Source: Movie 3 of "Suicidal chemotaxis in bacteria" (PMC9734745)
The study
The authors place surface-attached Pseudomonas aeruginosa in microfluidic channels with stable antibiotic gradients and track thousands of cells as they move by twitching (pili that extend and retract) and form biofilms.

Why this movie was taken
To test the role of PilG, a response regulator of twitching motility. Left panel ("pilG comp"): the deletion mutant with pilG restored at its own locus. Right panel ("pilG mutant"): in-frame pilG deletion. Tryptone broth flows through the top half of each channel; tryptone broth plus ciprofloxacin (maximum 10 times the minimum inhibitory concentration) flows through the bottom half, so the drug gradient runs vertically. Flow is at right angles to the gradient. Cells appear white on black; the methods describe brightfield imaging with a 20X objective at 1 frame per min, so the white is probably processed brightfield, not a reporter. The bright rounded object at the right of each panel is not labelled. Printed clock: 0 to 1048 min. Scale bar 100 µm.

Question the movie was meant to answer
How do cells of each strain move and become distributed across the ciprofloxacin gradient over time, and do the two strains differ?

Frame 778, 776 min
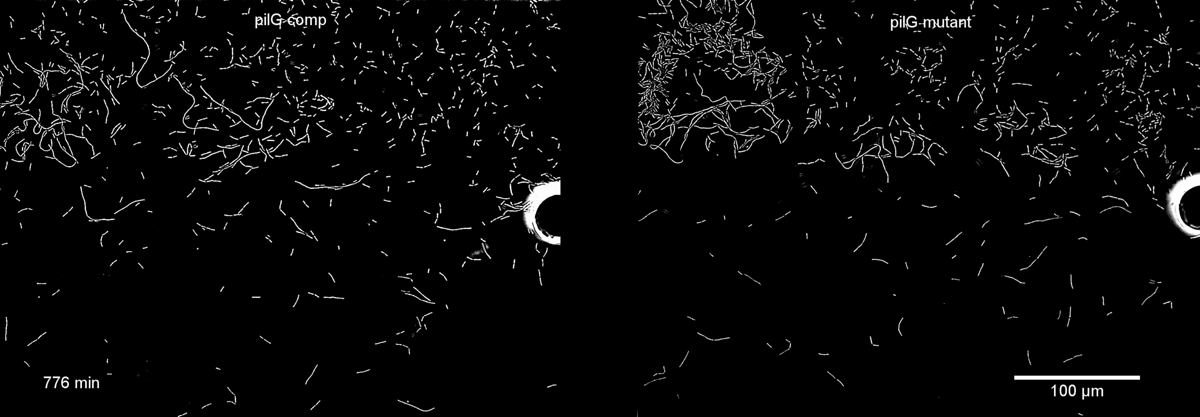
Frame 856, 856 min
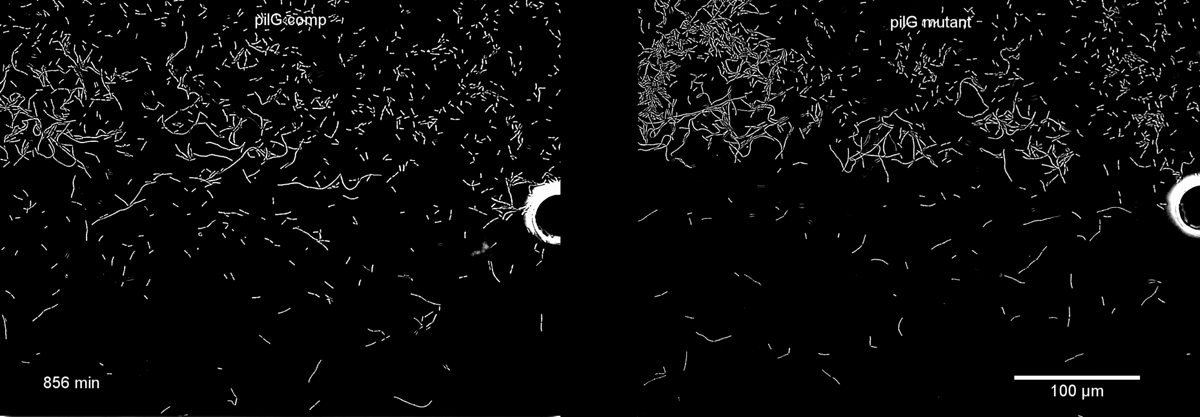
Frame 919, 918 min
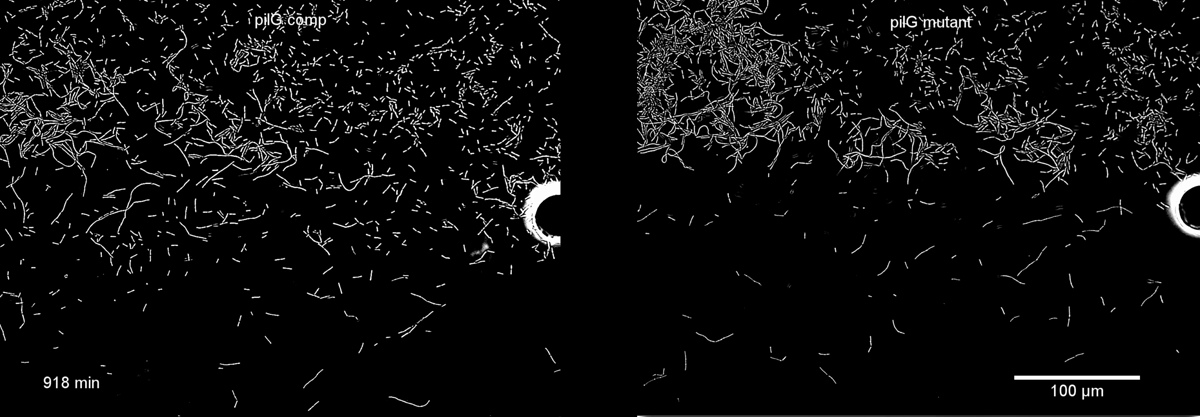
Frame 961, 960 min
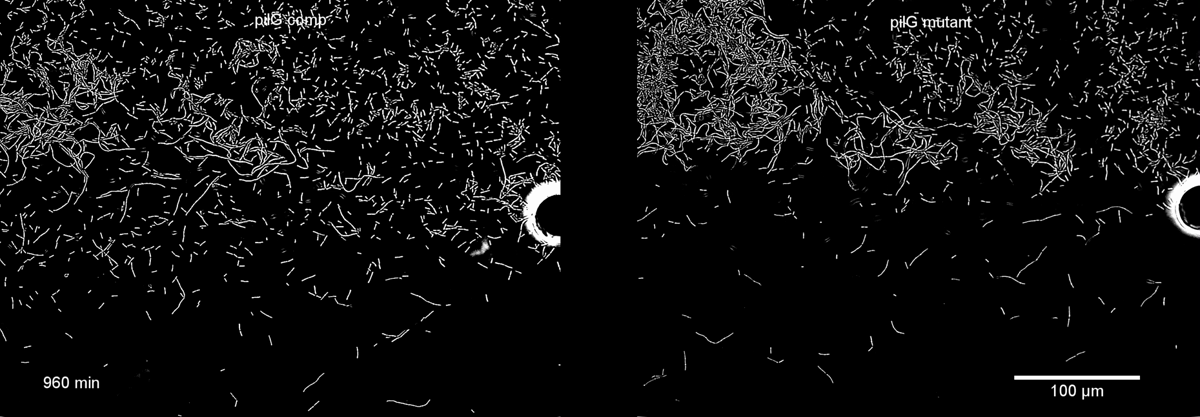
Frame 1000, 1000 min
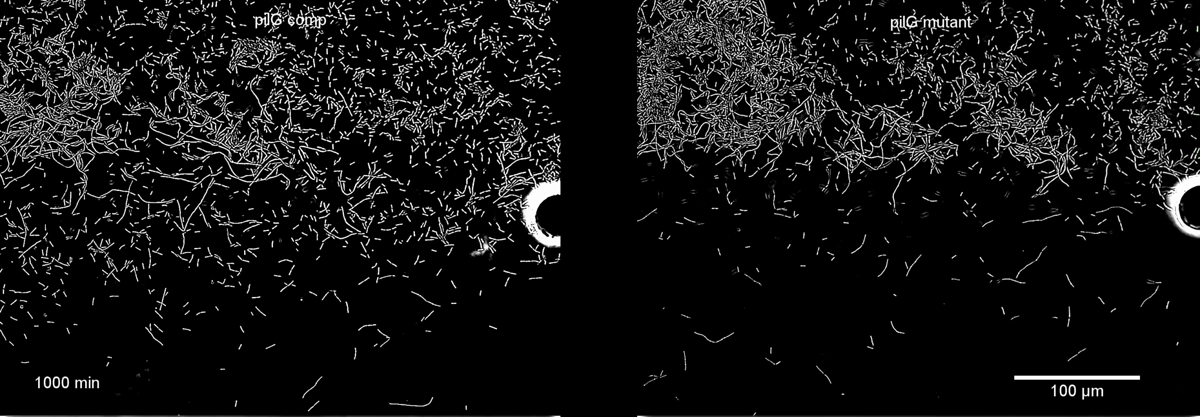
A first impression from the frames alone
Late arrivals stay short at depths where earlier residents became filaments. Between about 176 and 396 min, cells of both strains in the middle and drug-rich regions became long. The many rods present in the overlapping zone from about 900 to 1048 min are mostly short. Short residence is the simplest reading. Other possibilities are that cells leaving a dense band grow slowly and so do not filament, that the band lowers local drug exposure, or that long-staying cells are lost. These imply different tolerance and fates.

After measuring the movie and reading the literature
Late drug-zone rods look short yet mostly elongate
In the complemented strain the rods that fill the drug-rich zone late in the movie are on average shorter than earlier residents near the growth edge, yet 106 of 138 short rods that could be followed were still elongating, so most are not stuck at a short length; whether they are short because they arrived recently or because they are dividing is not settled.

Three gaps come first. Residence time from arrival could not be followed for the hours needed, division could not be counted in the crowded late frames, and no drug map exists.

The reader noticed that rods filling the drug zone after about 900 min look short where earlier residents had become filaments. At fixed depth in the complemented strain, the share of unbranched objects longer than 8 µm fell from 0.78 to 0.25 and from 0.78 to 0.43 in the two bands nearest the growth edge. It fell little in the next band, fell again at y 300-340 (few early cells) and did not fall in the deepest band. The mutant fall is weaker. The pattern is real but partial.

Do the late rods stay short? In the complemented strain mostly not: 106 of 138 short late tracks grew at least 10% per hour, against 78 of 90 on first exposure. After an hour late cells had reached about 1.5 times their starting length and early cells about 1.3. Slow growth is therefore unlikely as the general reason there. In the mutant beyond y 230, however, 13 of 21 short late tracks grew less than 10% per hour. The contrast with the middle period is selected, and is absent at y 180-230.

Why is the late crowd short? Recent entry is my leading reading, at about even odds. Tracked crossings favour the drug side, 26 against 5 at one line, and foreground rises faster than tracks elongate. But the counted net crossings, 13, 32 and 4 at three depths, are below the rise in objects beyond them, about 79, 56 and 26. Lossy tracking may explain this; so may division. Two divisions are visible beyond the midline, and late growth at one depth exceeds first exposure, 43% against 28% per hour. Late drug relief near the edge is thus a serious rival.

Repetition is weak: one depth band of Movie 1, no consistent fall in Movie 2, too few cells in Movie 4.

The source paper plots entry (Fig. S10), says SOS stalls division and shows that cells isolated deep in the gradient do not regrow. I found no lengths or elongation rates in what I read. Continued growth followed by arrest and mixed filaments and rods in gradients are known in E. coli. This is a new case of a known kind. What is seen is that a snapshot length here does not show that growth has stopped; the cause is untested.

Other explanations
(a) Late local drug relief or protection, so that cells grow and divide: about 32%. For: late growth at y 220-260 is 43 %/h [30,48] versus 28 [22,31] on first exposure; mutant y 180-220 goes from 7 (650-850 min) to 41 %/h (950-1049) with net tracked crossings at y 200 of only +5 in that last window, while >12 µm mutant filaments there stay near 1 %/h (n=7); two late complemented divisions seen by eye at y about 248 and 272 px; crossings too few (above). Against: at y 260-340 rates are close to first exposure; no drug measurement. Can act together with turnover. (b) Late cells grow slowly and so do not filament: about 4% in the complemented strain (32 of 138 tracks below 10 %/h). It does fit most of the few mutant rods beyond y 230 (13 of 21 below 10 %/h), which may be old residents; not tested. (c) Long cells are lost: about 4% as main cause; isolated disappearances are 0-2.5 per band per hour, but late counts are suppressed by crowding. (d) Measurement artefact: about 5%. Touching would lengthen late objects; excluding clumps could favour short isolated rods. (e) Landing from the flow: about 5% as main cause; defocused rods seen late, isolated appearances up to 5.4/h in one band, late counts limited by crowding.

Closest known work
Nearest opened: PMC9734745, the same experiment; reports entry, SOS and terminal fate. Left as new: length and elongation rate of late against early cells at fixed depth. PMC8981919 (opened, passages): E. coli biofilm expands from low into high ciprofloxacin with filaments and some normal-size rods together, put down to tolerance and biofilm protection; same mixed lengths and advancing front; different species, no single-cell residence test in the passages read. PMC12759072 (opened, passages): E. coli in a mother machine at low ciprofloxacin; some cells keep growing and dividing with filamentation while others stop; same growth then arrest, no migration or gradient. PMC10896071 (search opening only, not opened): P. aeruginosa filamentation and lysis under levofloxacin.

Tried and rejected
Split-minus-merge division counting: dominated by septal flicker, no clear signal late even in the undrugged band. Isolated-end division counting: zero usable ends late in every band including undrugged, so its zeros are not evidence. Landing counts: suppressed by crowding. Connected-object lengths: inflated by touching. First batch script gave no output; rewritten. Other-movie lengths: cruder mask, Movies 2 and 4 in pixels. Withdrawn from my first draft: that recent entrants dominate, and that late rods elongate in both strains at all depths.

